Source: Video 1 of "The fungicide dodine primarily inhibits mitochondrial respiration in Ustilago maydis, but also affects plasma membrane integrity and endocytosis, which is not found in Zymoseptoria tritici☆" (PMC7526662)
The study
The authors use live-cell imaging to ask how the fungicide dodine, an amphipathic lipophilic cation, acts on cells of two crop pathogens, the corn smut fungus Ustilago maydis and the wheat pathogen Zymoseptoria tritici.

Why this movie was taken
It is a photobleaching (FRAP) experiment on the plasma membrane of yeast-like U. maydis cells expressing GFP-Sso1, a fluorescent syntaxin that marks the plasma membrane (shown in greyscale). Top panel: cell given the solvent methanol (Control). Bottom panel: cell given 10 µg/ml dodine. Treatment was for 30 min before imaging. The movie opens with a pre-bleach image; a box and "Laser" in the second frame mark the central area, 2-3 µm, bleached with a 405 nm laser. Any later return of signal there is taken to reflect lateral diffusion of unbleached GFP-Sso1. The methods give images every 30 s for 5 min; whether the movie keeps that spacing is unsure. Time is printed at lower left, ending at 5.0 min. Scale bar 3 µm.

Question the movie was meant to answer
How does GFP-Sso1 fluorescence in the bleached membrane behave over time, and does it differ between control and dodine-treated cells?

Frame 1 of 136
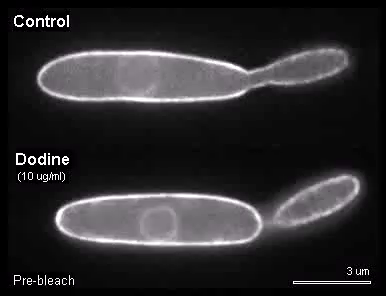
Two yeast-like *Ustilago maydis* cells, each a cigar-shaped mother bearing a polar daughter bud, carry GFP-Sso1 in their plasma membranes. Sso1 is a syntaxin, a SNARE protein anchored by a single transmembrane helix. In fungi, such proteins pair with SNAREs on secretory vesicles to drive fusion, which supplies the growing bud with membrane and wall-building enzymes. Because the anchor sits in a fluid bilayer, Sso1 should drift sideways, at a speed set by lipid packing, crowding and any attachments. Bleaching a central patch will test that: unbleached protein must come in from the flanks, although vesicle delivery could add some. Dodine is a lipophilic cation that could insert among the lipids and alter this mobility.

Before bleaching, both mothers have a bright, nearly continuous rim, so after 30 min in dodine the treated cell still holds Sso1 at its surface, with no gross loss, large clusters or collapse of shape. Its neck is faint, probably because it lies out of focus. Each mother also shows a faint internal ring, clearer in the dodine cell, probably nuclear envelope carrying some GFP-Sso1 in the endoplasmic reticulum. This still image shows where Sso1 is, but says nothing yet about whether it moves.

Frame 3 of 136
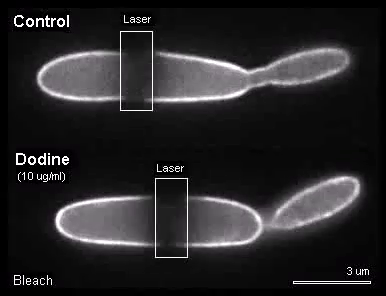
The 405 nm laser has destroyed the GFP fluorophores on Sso1 in a central band of each mother cell. The protein is probably still there, dark, within an intact membrane, so the gap in each rim marks lost fluorescence rather than lost bilayer. The flanking membrane and the buds keep their GFP-Sso1, giving each cell a bright reservoir on both sides of the band, from which lateral diffusion would carry bright Sso1 inward as bleached Sso1 moves out.

The loss is wider than the 1.25 µm box and unequal. On the upper rim, Sso1 signal is below half of the flank level over about 1.7 µm in the control but 2.3 µm in the dodine cell. The treated membrane therefore starts with more to refill, which must be kept in mind when the cells are compared.

The internal rings have gone too. In the dodine cell, part of the ring lay outside the box, but the rim and the haze beside it are also dimmed there, so laser spread is probably enough to explain the loss. Exchange of Sso1 through the continuous ER and nuclear envelope during bleaching could have added to it.

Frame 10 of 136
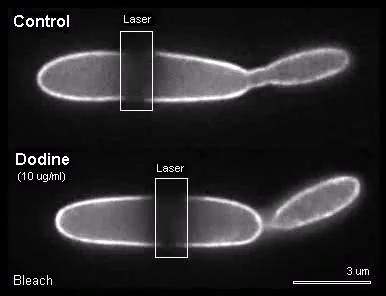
Neither cell shows any redistribution of GFP-Sso1 over this interval. The gaps in both rims, the flanking membrane and the buds all match the first post-bleach image, and the printed label still reads "Bleach". The movie is most likely holding a single exposure, so the lack of recovery does not mean that Sso1 is immobile in either membrane.

The held image does sharpen the baseline. In each mother the lower rim was bleached less widely than the upper (about 1.3 against 1.7 µm in the control, 1.6 against 2.3 µm in the dodine cell), and some dim Sso1 already lies inside the box there, so that signal must not be counted later as recovery. In both cells the upper rim fades gradually and begins to do so outside the box, further out in the dodine cell. That probably reflects laser spread, with perhaps some Sso1 exchange before the image was taken. Since the distance bright Sso1 must travel affects how fast a gap refills, each rim is best judged against its own starting profile.

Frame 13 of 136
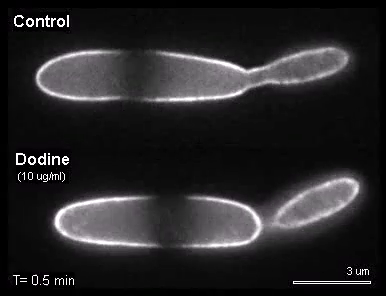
GFP-Sso1 has begun to creep back into the control membrane 0.5 min after bleaching. The darkest part of its upper gap is shorter, with a dim fringe ahead of the bright rim, and a faint line now spans the lower gap. Signal entering from the edges is what lateral diffusion predicts, whereas scattered vesicle delivery should brighten the middle independently.

The dodine cell changes slightly too: Sso1 advances a little on the bud side of its upper gap, and the lower gap gains a trace. The centre of its upper gap, about a tenth of the flank level, is darker than the control's, but the unequal starting profiles mean one time point cannot show a difference in mobility.

Sso1 moves only a fraction of a micrometre in this time. That fits the slow diffusion known for yeast plasma membrane, where single-pass proteins move at no more than about 0.0025 µm²/s [PMC7291136]. The internal haze stays dark at the band too; soluble GFP would mix within seconds, so this haze probably comes mostly from membrane above and below focus.

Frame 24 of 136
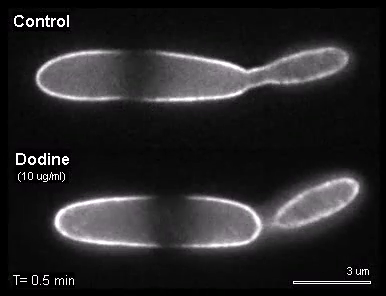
Neither membrane shows any further movement of GFP-Sso1. The bright fronts, the remaining gaps and the buds all match the previous image, and the clock still reads 0.5 min, so this is one exposure held on screen and not a pause in diffusion. Nothing here shows whether Sso1 is mobile or trapped in either cell.

The held image allows a fairer baseline. The upper gaps are close in length but not equal: signal is below 30% of the flank level over about 1.35 µm in the control and 1.55 µm in the dodine cell, whose centre is also darker. In budding yeast, single-pass membrane proteins diffuse at no more than about 0.0025 µm²/s [PMC7291136]. At that rate or slower, Sso1 should only partly refill gaps of this size over several minutes. A much deeper lasting gap in the dodine cell, beyond what its wider start explains, would suggest that the drug slows Sso1, while similar closure would argue against a strong effect.

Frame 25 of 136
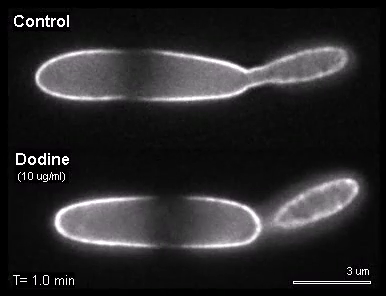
GFP-Sso1 keeps moving into the bleached membrane of the control cell. By 1.0 min a dim line crosses its upper gap and the lower gap holds about a quarter of the flank signal. The band across its interior has also become less dark relative to its flanks, which supports the earlier idea that this haze is mostly membrane above and below focus, now refilling too. The signal is still strongest next to the bright flanks and weakest at the centre, as expected from lateral diffusion.

In the dodine cell, Sso1 advances less on the upper side, where the gap's centre stays near a tenth of the flank level, and the interior band barely lightens. Its lower gap does gain some signal, so its Sso1 is not motionless. The upper lag is a first hint of slower Sso1 movement, perhaps because dodine changes lipid packing, but it is one cell with a wider starting gap.

Bright patches along both bud rims keep about the same contrast as before, so neither bud is gathering Sso1 into stronger clusters.

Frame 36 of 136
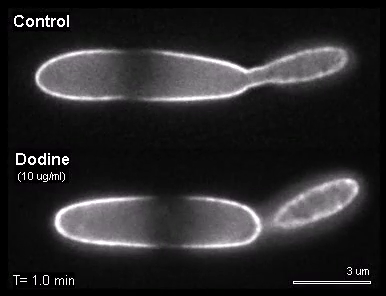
GFP-Sso1 shows no further movement in either cell: the fronts, gaps and interior bands are unchanged and the clock still reads 1.0 min, so this is the same exposure held on screen and says nothing about Sso1 stalling.

The held image does temper the hint of slower Sso1 in dodine. The upper membrane supports it, since a dim line of Sso1 crosses the control gap while the centre of the treated gap stays nearly dark. The lower membrane is less clear: the treated cell's dim stretch there is longer, about 1 µm against 0.5 µm, but it began longer too, and the two centres are almost equally filled. A drug that stiffened or crowded the whole bilayer should slow Sso1 on both sides, so the lower membrane should come to lag as well if that is what dodine does.

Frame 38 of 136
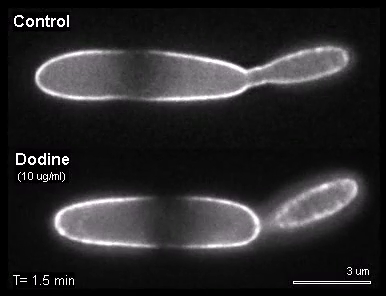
GFP-Sso1 continues to flow into the control cell's bleached membrane by 1.5 min. The dim line across its upper gap is a little stronger, the lower gap rises to about a third of the flank level, and the interior band, which I take to be membrane above and below focus, blends more into its flanks. The centre is still the dimmest part, so the supply still looks like lateral diffusion from both sides and not vesicle delivery into the middle.

In the dodine cell, Sso1 hardly advances: the upper gap keeps a nearly dark centre, the lower gap gains nothing in this step and the interior band stays darker. The lag is now visible on both rims, which strengthens the case for slower Sso1, perhaps because inserted dodine alters lipid packing or order, although the treated gaps also began wider.

Some Sso1 patches on the bud rims have changed, but others stay near their place, including one on the lower rim of the dodine bud. A few may therefore last for tens of seconds; small focus shifts could account for the rest.

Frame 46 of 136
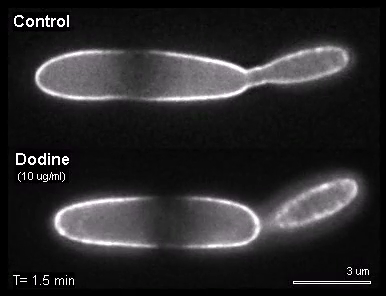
GFP-Sso1 shows no further movement in either cell: the fronts, gaps, interior bands and bud patches are unchanged and the clock still reads 1.5 min. This is one exposure held on screen, so it gives no evidence that Sso1 has stalled.

The held image does call for some caution about slower Sso1 in dodine. Far from the band the two cells' interior haze is similar, but just beside the band the treated cell's is dimmer, because more of its membrane was bleached. Bright Sso1 therefore has further to come, so each cell should be judged against its own starting profile. On that basis the control band has still risen more, to about 40% of its flanks against about 30% in the treated cell, and its upper gap holds a dim line where the treated gap is nearly dark. The difference therefore remains. Slower diffusion and a partly immobile pool of Sso1 would look alike this early.

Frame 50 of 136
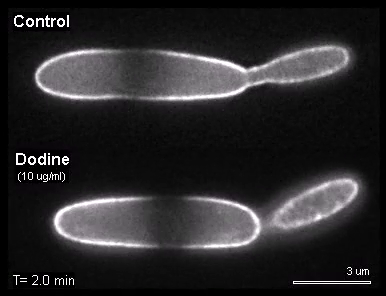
GFP-Sso1 keeps spreading into the control cell's bleached membrane. At 2.0 min a more continuous dim line crosses its upper gap, still weakest at the centre, and the lower gap holds about a third of the flank signal. The interior band is fading slowly into its flanks, as expected if Sso1 also diffuses through membrane above and below focus.

The dodine cell gains almost nothing in this step: the centre of the upper gap stays near a tenth of the flank level, the interior band is as dark relative to its flanks as before, and a dim line of Sso1 spans the lower gap. That line is stronger than it was at 0.5 min, so the cell's Sso1 is probably not fully trapped. Recovery lags on both sides, which favours slower movement, although a partly immobile pool remains possible.

The Sso1 patch on the lower rim of the dodine bud, present at 1.5 min, is brighter. Sso1 could be gathering there, but the bud's base near the neck is also sharper, so a focus shift could explain it.

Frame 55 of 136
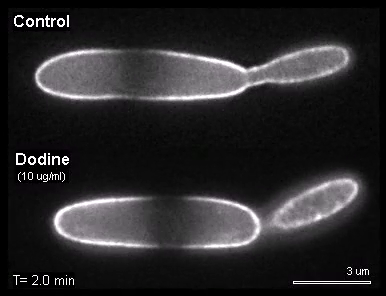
GFP-Sso1 has not moved further in either cell: the upper and lower fronts, interior bands and bud patches are the same, and the clock still reads 2.0 min. This is one exposure held on screen, so it gives no sign that Sso1 has stalled.

The held image does allow a rough check on speed. Spreading each rim's own 0.5 min profile by simple diffusion reproduces the control's later profiles at about 0.001 µm²/s on both rims, within the limit of about 0.0025 µm²/s reported for single-pass proteins in yeast plasma membrane [PMC7291136]. The treated cell needs about half that or less, roughly 0.0003-0.0005 µm²/s, on both rims at this time. Because each rim is compared with its own start, the wider gap in dodine does not by itself explain the lag. The estimate assumes that all the Sso1 is mobile and that all recovery is lateral.

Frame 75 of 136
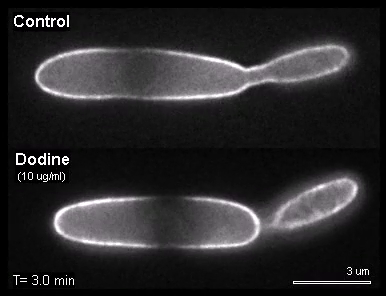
GFP-Sso1 goes on spreading into the control's bleached membrane between 2.0 and 3.0 min. The centre of its upper rim rises from about 22% to 28% of the flank level and the lower rim from about 33% to 41%, while the bright flanks dim slightly and the interior band lightens. That is the pattern expected when bright Sso1 drains sideways from the flanks into the gap, although some display scaling or imaging bleach may add to the dimming.

In the dodine cell, Sso1 gains almost nothing over the same minute: the upper centre stays near 11% and the lower rim near 22%, with the interior band only slightly less dark. The gap between the cells is therefore widening on both rims, which favours slowed movement, probably through altered lipid packing, or a partly immobile pool.

The patch on the dodine bud's lower rim was still visible at 2.5 min and has dimmed by 3.0 min, so this Sso1-rich site lasted one to two minutes or drifted out of focus.

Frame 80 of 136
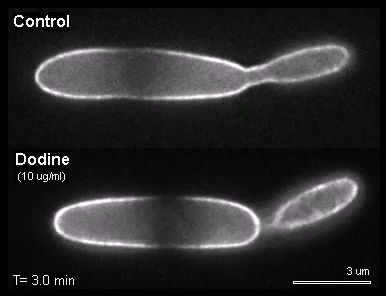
GFP-Sso1 shows no further movement in either cell. The fronts, gaps, interior bands and bud rims are unchanged and the clock still reads 3.0 min, so this is one exposure held on screen and not evidence that Sso1 has stalled.

The held image shows how the dodine cell lags. Sso1 tapers into the upper gap from both flanks, but a stretch of roughly 1 µm at the centre barely stands out from the haze, and a dim stretch of about 0.8 µm remains on the lower rim. The control's upper rim, by contrast, carries a dim but traceable line of Sso1. Slowed diffusion, perhaps from dodine altering lipid packing, and a partly immobile pool of Sso1 both still fit. If Sso1 is only slowed, the treated gap should keep filling, if very gradually; a lasting plateau would favour an immobile pool.

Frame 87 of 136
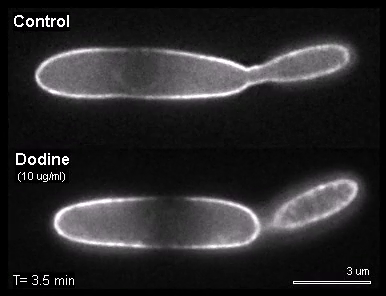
GFP-Sso1 gains little in either membrane between 3.0 and 3.5 min. In the control, the upper centre stays at about 28% of the flank level and the lower rim rises only slightly; both rims are traceable from flank to flank but clearly dimmer in the middle. In the dodine cell, Sso1 still tapers into a dark upper centre, and a short dim stretch remains below. Since the untreated membrane also pauses in this step, one 0.5 min interval is too short to tell slow filling from a plateau, and slowed diffusion and a partly immobile pool both remain possible.

In the control, the remaining dark zone looks rounder and lies where the nucleus showed before bleaching. That zone was then brighter than the surrounding cytoplasm, so its darkness now probably means that the signal around or within the nucleus has not returned, while the membrane haze on either side has begun to refill.

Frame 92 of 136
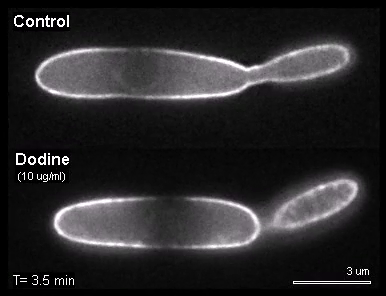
GFP-Sso1 shows no movement in either cell. The fronts, gaps, interior bands and bud rims match the previous image and the clock still reads 3.5 min, so this is one held exposure and gives no evidence of a plateau in the dodine cell.

The held image does help with one alternative: the treated cell might recover less because it has too little bright Sso1 left to supply the gap. Its rim is still strongly fluorescent on both flanks, about as bright as the control's, so a shortage of Sso1 is unlikely, although display saturation could hide a modest difference. The lag therefore more likely lies in how Sso1 moves through the membrane, either slowly or with part of it held in place. On the lower rim a thin line of Sso1 still crosses the dim stretch, so the membrane there is continuous.

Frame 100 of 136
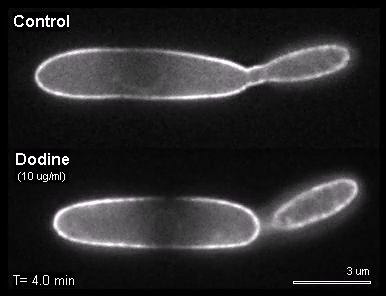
GFP-Sso1 moves further into the control membrane by 4.0 min. The upper rim is now traceable throughout and its centre has risen to about a third of the flank level, the lower rim to nearly half, and the interior band blends further into the flanks. A clear gradient remains, so Sso1 is still far from evenly spread.

The dodine cell gains very little: the centre of its upper gap remains near an eighth of the flank level, although the darkest stretch looks shorter, about 0.75 µm against 1 µm, and the dim lower stretch is thinly bridged. This is too small a step to rule out a plateau, but taken with the slow rise since 0.5 min it suggests that at least part of the Sso1 still moves.

The beading of the dodine bud's rim has not clearly changed. A small ring near its base could be an internal membrane compartment, but one image cannot identify it.

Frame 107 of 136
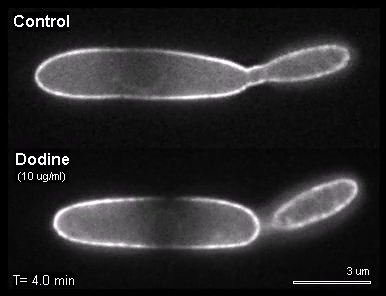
GFP-Sso1 shows no further movement in either cell: the fronts, rims and interior bands are unchanged and the clock still reads 4.0 min, so this is one held exposure and not a plateau.

The held image allows a rough estimate of how much dodine slows Sso1. Spreading each rim's 0.5 min profile by diffusion matches the control at about 0.001 µm²/s and the treated cell at about 0.0003-0.0005 µm²/s, on both the upper and the lower rim. Apparent mobility is thus roughly three-fold lower in this treated cell, or part of its Sso1 is held in place. Sso1 tapers into the gap from both flanks, so a blocked supply on one side, for example at the bud neck, would not explain the lag. The lower membrane looks better filled mainly because it was bleached less widely; it lags behind the control by about as much.

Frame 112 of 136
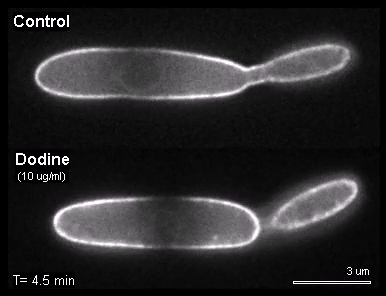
GFP-Sso1 changes little in either bleached membrane by 4.5 min. The control mother's rim is continuous, but its upper centre still carries only about a third of the flank signal. The treated cell's Sso1 still tapers into a dim upper centre, at about an eighth of its flanks, and the lower rim keeps a thin stretch. Slow filling remains likelier than complete trapping, but some Sso1 could still be held in place.

The control's dark interior is now a round zone with a faint edge, most likely the nucleus, perhaps with a little GFP-Sso1 back in its envelope through the continuous ER. Because this zone was brighter than its surroundings before bleaching, its darkness mixes unreturned nuclear-region signal with membrane above and below focus, and it is a poor measure of plasma-membrane recovery. The treated interior is still a band.

The ring at the base of the dodine bud is gone. A small bright spot has appeared inside the treated mother, toward the bud and about 0.2 µm inside the rim, where the haze was already slightly brighter. It could be a vesicle or endosome carrying Sso1, but one image cannot tell.

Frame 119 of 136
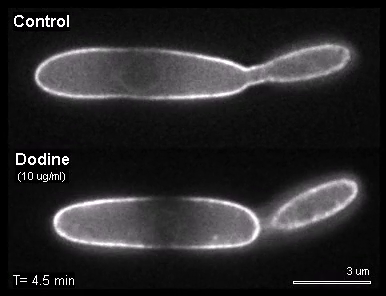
GFP-Sso1 has not moved further in either cell. The rims, interiors and buds are unchanged and the clock still reads 4.5 min, so this is one held exposure and gives no evidence of a plateau.

The held image shows that incomplete recovery is not, by itself, a sign of dodine-trapped Sso1. The control's upper rim is continuous but still clearly dimmer and thinner at the centre than on the flanks, so Sso1 has not equilibrated there either; slow diffusion leaves the same central dip in an untreated membrane. What sets the treated cell apart is how deep its dip remains: its upper centre barely stands out from the haze, with bright Sso1 tapering in from both sides. That still favours slower movement, probably through altered lipid packing, without excluding a partly immobile pool.

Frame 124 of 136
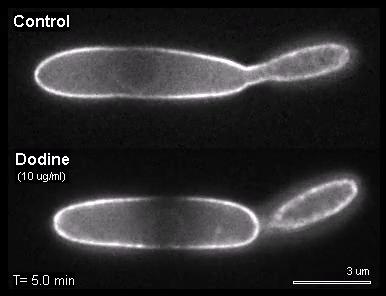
GFP-Sso1 ends the recording at 5.0 min with little further gain in either cell. In the control, Sso1 forms a continuous upper rim whose centre reaches about 35% of the flank level, and the lower rim nearly half. In the dodine cell, it still tapers from both flanks into an upper centre near 14%, and the lower rim keeps a thin stretch at a little over a quarter.

The control also gains little in this step, so five minutes cannot separate slowed Sso1 from partly immobile Sso1. In this pair of cells, dodine goes with weaker lateral recovery while the rim stays intact, probably through altered lipid packing. Related lipophilic-cation work shows that dodine also lowers cellular ATP in Zymoseptoria tritici [PMC7105494], so reduced vesicle delivery could add to the lag, but the inward tapering points mainly to diffusion.

The control's faint nuclear edge is less distinct now, so Sso1's return to the envelope is uncertain. The treated mother's internal spot is dimmer, drawn out, and about 0.25 µm further from the rim, so it may have moved inward, or a different object has come into focus.

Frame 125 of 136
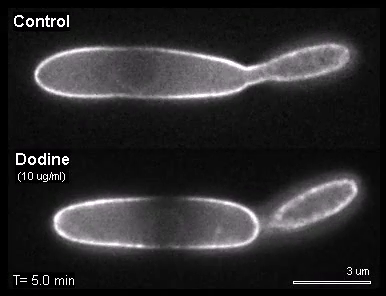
GFP-Sso1 shows no further movement in either cell. The rims, interiors and buds are unchanged and the clock still reads 5.0 min, so this is the final exposure held on screen and not a plateau.

The control's remaining central dip is what slow diffusion predicts: at about 0.001 µm²/s, the middle of a bleached stretch nearly 2 µm wide regains only part of its signal in 5 min, so no immobile Sso1 is needed to explain it. The treated cell's deeper dip fits the same process running about three times slower, probably through altered lipid packing. It fits about equally well if only around half of the Sso1 on its upper rim is mobile and moves nearer the control rate. The recording is too short to choose between these, and the estimate rests on one cell per condition.

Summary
Sso1 is a membrane-anchored SNARE that sits in the fluid plasma membrane and can drift sideways within it. Before bleaching, GFP-Sso1 lined both mothers and buds, so 30 min of dodine had not removed it from the surface. The laser then destroyed GFP in a central band, more widely in the dodine cell, leaving bright Sso1 on both flanks to replace bleached protein by diffusion.

In the control, Sso1 entered from the edges by 0.5 min and crossed the upper gap as a dim line by 1.0 min. Between 0.5 and 5.0 min the centre of the upper rim rose from about 14% to 35% of the flank level, and the lower rim from about 22% to 48%. In the dodine cell the upper centre rose only from about 10% to 14%, and the lower from about 16% to 28%. Recovery tapered inward from the flanks, as diffusion predicts, and remained incomplete even in the control. Dodine probably alters lipid packing, but the movie does not show the mechanism.

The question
GFP-Sso1 fluorescence returns gradually from the edges in both cells, and less in the dodine cell on both rims. The movie answers the question partly. Frames 25, 55, 100 and 125 (1.0, 2.0, 4.0 and 5.0 min) show the difference best on the upper rim; frame 24 (0.5 min) shows that the treated gap began somewhat longer and darker. Allowing for each rim's own starting profile, the recovery fits diffusion at about 0.001 µm²/s in the control, within the limit reported for single-pass proteins in yeast membranes [PMC7291136], and about three-fold slower in dodine. The rise on the treated lower rim argues against complete trapping, but five minutes cannot separate slower diffusion from a partly immobile pool. For comparison, azoles also slow GFP-Sso1 recovery in Zymoseptoria tritici [PMC11143370]. With one cell per condition and some display saturation, the size and generality of the effect need measured curves from many cells.

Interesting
First, the nuclear region, brighter than the cytoplasm before bleaching, went dark and did not clearly recover; in the control it remained as a round dark zone from about 3.5 min. The ER may hold little Sso1 and refill slowly, and laser spread probably removed the part outside the dodine cell's box. Confidence is moderate for the loss, low for the cause. An ER marker and a smaller bleach spot would test this.

Second, some Sso1-rich patches on the bud rims kept their place between images, such as one on the dodine bud that lasted from about 1.0 to 2.5 min, while overall beading did not clearly change. They could be secretory or endocytic sites, but focus and membrane folds may contribute. Confidence is low. Fast z-stacks with exocyst and actin-patch markers would help.

Third, a small bright spot appeared inside the treated mother at 4.5 min, and a dimmer one lay about 0.25 µm further in at 5.0 min. It could be an endosome carrying Sso1. In the paper's Lifeact movie, however, actin patches in cells given twice this dose mostly stay in place over tens of seconds while control patches come and go, so fresh endocytosis may be limited. Confidence is low. Co-imaging Rab5 in treated and control cells would test it.

